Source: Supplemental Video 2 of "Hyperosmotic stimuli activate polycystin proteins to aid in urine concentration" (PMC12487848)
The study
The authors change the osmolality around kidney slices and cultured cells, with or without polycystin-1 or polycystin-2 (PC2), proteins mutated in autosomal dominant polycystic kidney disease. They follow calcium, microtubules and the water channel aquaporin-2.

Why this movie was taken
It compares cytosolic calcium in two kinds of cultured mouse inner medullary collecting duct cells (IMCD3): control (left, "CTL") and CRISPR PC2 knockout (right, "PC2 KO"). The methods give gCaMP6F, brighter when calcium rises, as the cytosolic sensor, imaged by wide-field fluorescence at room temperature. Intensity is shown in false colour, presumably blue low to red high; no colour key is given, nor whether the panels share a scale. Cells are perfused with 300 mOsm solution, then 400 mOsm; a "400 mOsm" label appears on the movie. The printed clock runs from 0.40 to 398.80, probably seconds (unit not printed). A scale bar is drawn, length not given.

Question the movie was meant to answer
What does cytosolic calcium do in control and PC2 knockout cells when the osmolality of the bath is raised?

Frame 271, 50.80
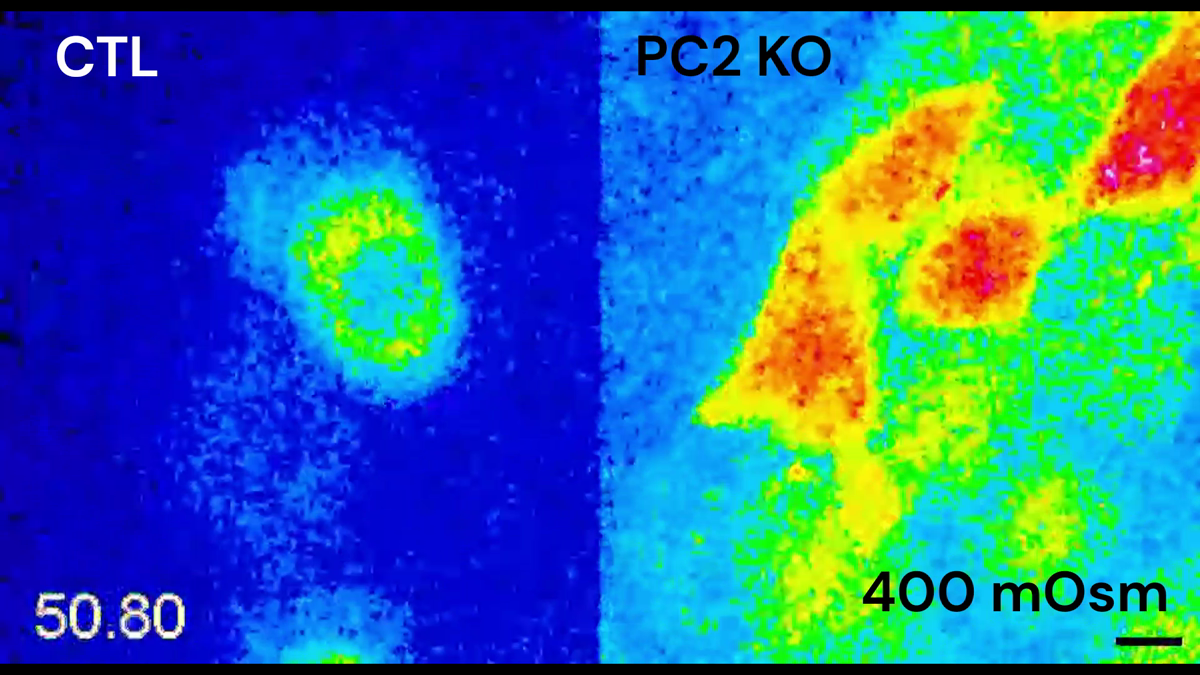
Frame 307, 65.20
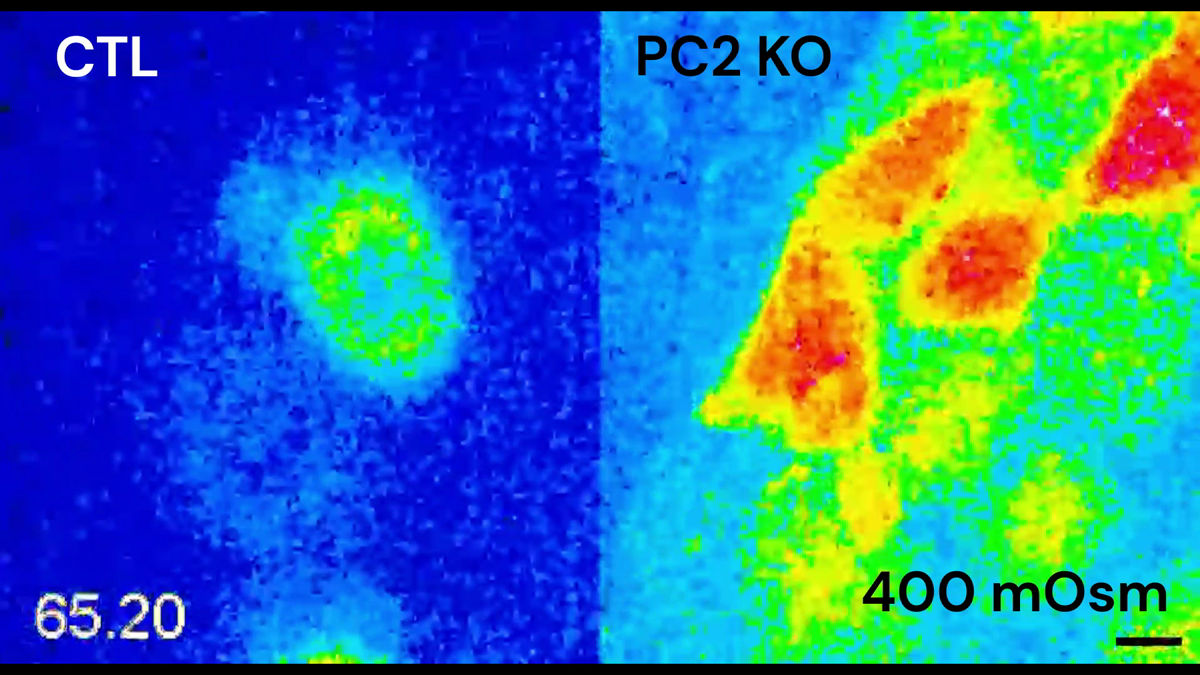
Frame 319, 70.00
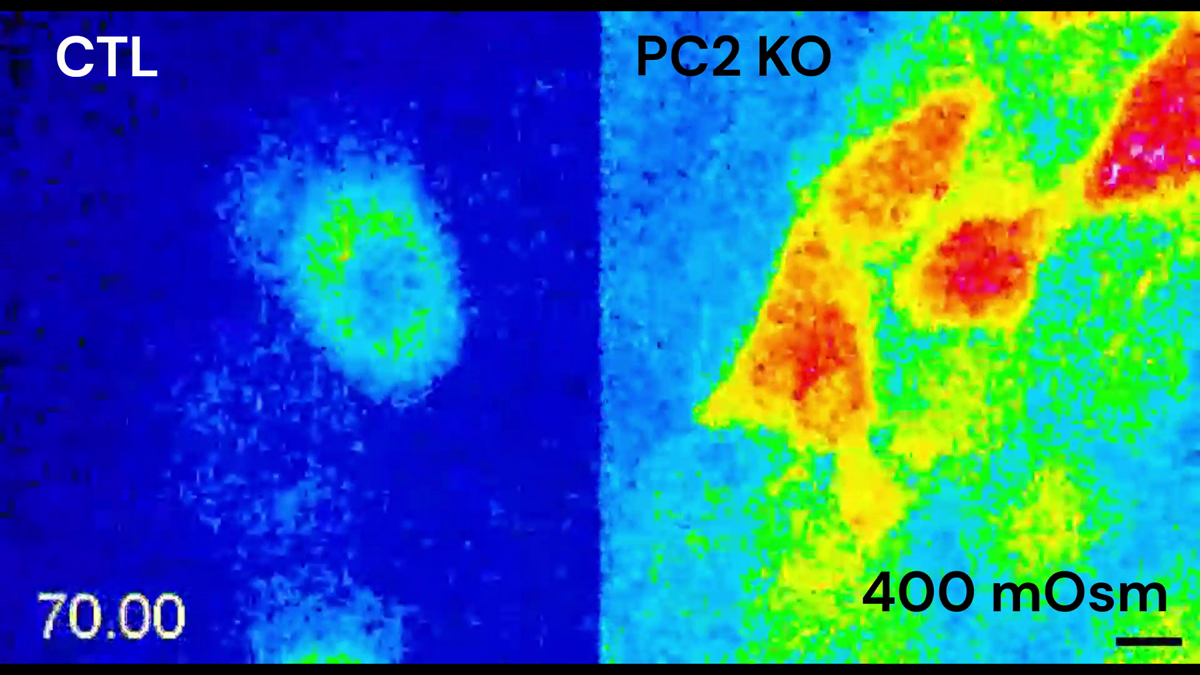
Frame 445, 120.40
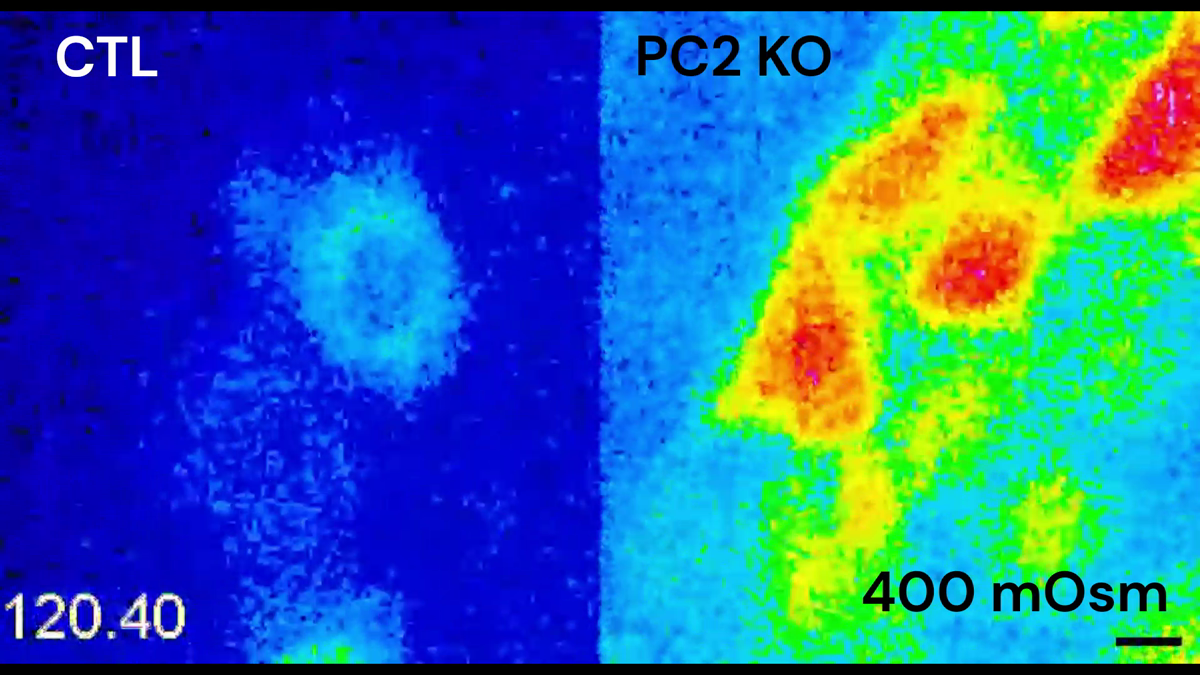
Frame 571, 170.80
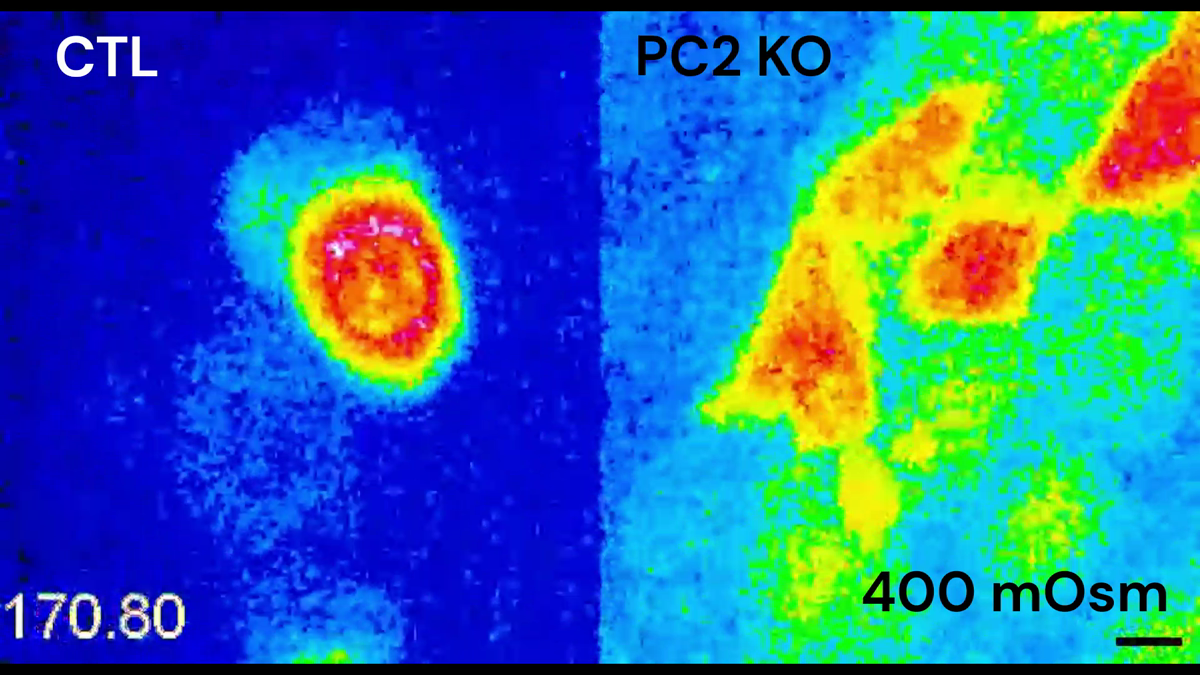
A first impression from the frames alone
The calcium hot spot moves around the nucleus from one episode to the next, in one direction. Seen: before the osmotic step and during the first ramp and its decay (about 34-50 and 171-204) the strongest gCaMP6F signal is on the side of the ring facing the adjoining cell. The second surge (about 288-296) peaks on the side facing the lower neighbour. The third spreads from there around the adjacent end of the cell (about 330-376). The last local rise (about 388-399) is on the opposite flank, with no neighbour in contact. Inference: a fixed cluster of channels, a fixed contact site or a single ciliary source would not move like this. One possibility is that each release leaves its ER region refractory or depleted, so the next event starts in adjacent ER that has recovered. Another is that the ER or microtubule network, or the cell's tilt, slowly rearranges after the osmotic step. The notes record separate sites but not this progression. It is one cell with few events, so the order could be chance.

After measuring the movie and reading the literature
Two calcium surges start from one spot
In one control kidney cell placed in saltier fluid, the first calcium rise came up almost evenly around the nucleus and both of the next two large surges began at the same spot and then spread, so the claimed one-way march of the source around the nucleus is not what the movie shows.

In the one bright control cell, 2 of 2 large surges after the first ramp began at the same spot; they did not begin at successive positions round the nucleus. No test of mechanism, and no second cell, is available.

The first reader saw correctly that the brightest side differs between moments: upper left, lower left, bottom, lower right. Brightness, however, mixes resting shape with change. Divided by its quiet level, the first osmotic ramp is almost even: sectors differ by 11-14%, near frame noise, and all rise within 2.4 s. Part of the upper-left signal belongs to a dim adjoining lobe.

The second surge starts at binned position (81,78) and the third at (80,76), peaking at (80,78) and (82,78), in a cell about 53 by 39 units. Tracked and fixed masks agree. A small flicker at 212 s lies at (84,78). During the second surge's start the mirror region and the neighbour hardly change, so stray light is not the cause. Calcium then spreads across the cell in about 3 s, and in the third surge in about 17-22 s. This spread, and the later fall of the lower-left side, produce much of the apparent march.

Results against a single source must be stated. Of 12 local brightenings above threshold, only 3 start at this spot. Two others are spread from it, two fall near display saturation, one lies at the lobe side, one lies nearby, and three small late rises begin at the top, lower right and top. The late change of side is therefore partly real, but it keeps no direction. The spot was also still raised before the third surge, so that surge may continue one episode. Random pairs of positions would agree within 3 units about 3% of the time and within 5 units about 7%, an estimate made after seeing the data.

A refractory or depleted origin should not fire again after 32 s while still raised; it did, so that proposal is not supported. A stationary excitable site for the two surges is the best fit (about 80%); which channel forms it, and whether it needs polycystin-2, is untested.

The paper plots repeated whole-cell peaks (Fig 1G; Supp Fig 5A) and proposes that PC2 recruits IP3 receptors (Supp Fig 6). The parts I read and viewed do not say where surges begin. Fixed initiation sites are well known (PMC5702060), as are diffuse and punctate release. What remains new is the osmotic setting and the even-then-focal order in one cell. The other two movies cannot test it.

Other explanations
1) Refractory or depleted ER, next surge starts in adjacent ER (first reader). Against: surge 3 restarts at the surge 2 spot about 32 s later, still raised. For: late small rises do begin elsewhere (363-388 s). About 7%.
2) Several release sites firing irregularly, the lower-left one dominant. For: 3 of 12 at the site and 3 late rises elsewhere. Compatible with the best explanation, and likely for the last 40 s.
3) Cell rearrangement, tilt or drift. Against: onset within seconds at a constant position, small edge shifts. May shape slow bias at 210-285 s. About 8% as main cause.
4) Light or overlap from neighbours. Explains part of the upper-left signal (245-256 s peak outside the cell; 237 s event). Not the 288 s event: the outside-edge and lower-cell ROIs stay at 2.0-2.6.
5) Trigger by the lower neighbour: its spot rises 210-216 s with the flicker, but it is quiet at 286-322 s. About 10%, for the flicker only.
6) Saturation and false colour: hide pattern only near 185-200 s.

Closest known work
Nearest: PMC5702060 (opened): puffs in HEK293 cells at immobile sites for many minutes; introduction says puffs recur at a few locations that often initiate global signals. Same: recurrent fixed origin. Differs: muscarinic/IP3 stimulus, TIRF, puffs not whole surges.
PMC7253181 (opened): punctate and diffuse IP3-evoked release. Differs: puffs there come in the rising phase, here the even rise precedes the focal surges.
PMC10497751 (opened): oscillations in collecting duct cells; no origin site in the passages read.
PMC5686115, PMC8302619 (abstract openings only): immobile licensed IP3 receptors.
Left as new: only the hyperosmotic collecting duct setting and the even-then-focal order, in one cell. 8 searches found no such report.

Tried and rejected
Vector angle of the raw ring: seems to rotate, but at times magnitude is only 0.01-0.03, so the angle is not meaningful. Nuclear-hole tracking: jumps with signal asymmetry. Tracked mask centre: jumps when the lobe brightens, so repeated with a fixed mask. Automated sector peaks: 4-8 sd events at scattered angles; recounted with residual maps, where lowering the threshold to the quiet 99.5th percentile (0.42) gives 16 episodes, several merged, 2 of which begin within 3 units of the site (258, 274.8 s); the large one from 283.6 s begins 6.4 units away and peaks 2.0 away. Lobe as part of the same cell: correlation 0.83, 0.79, then 0.23, -0.40, unresolved. Earlier chance estimate from angles (8-11%) replaced by the positional simulation.

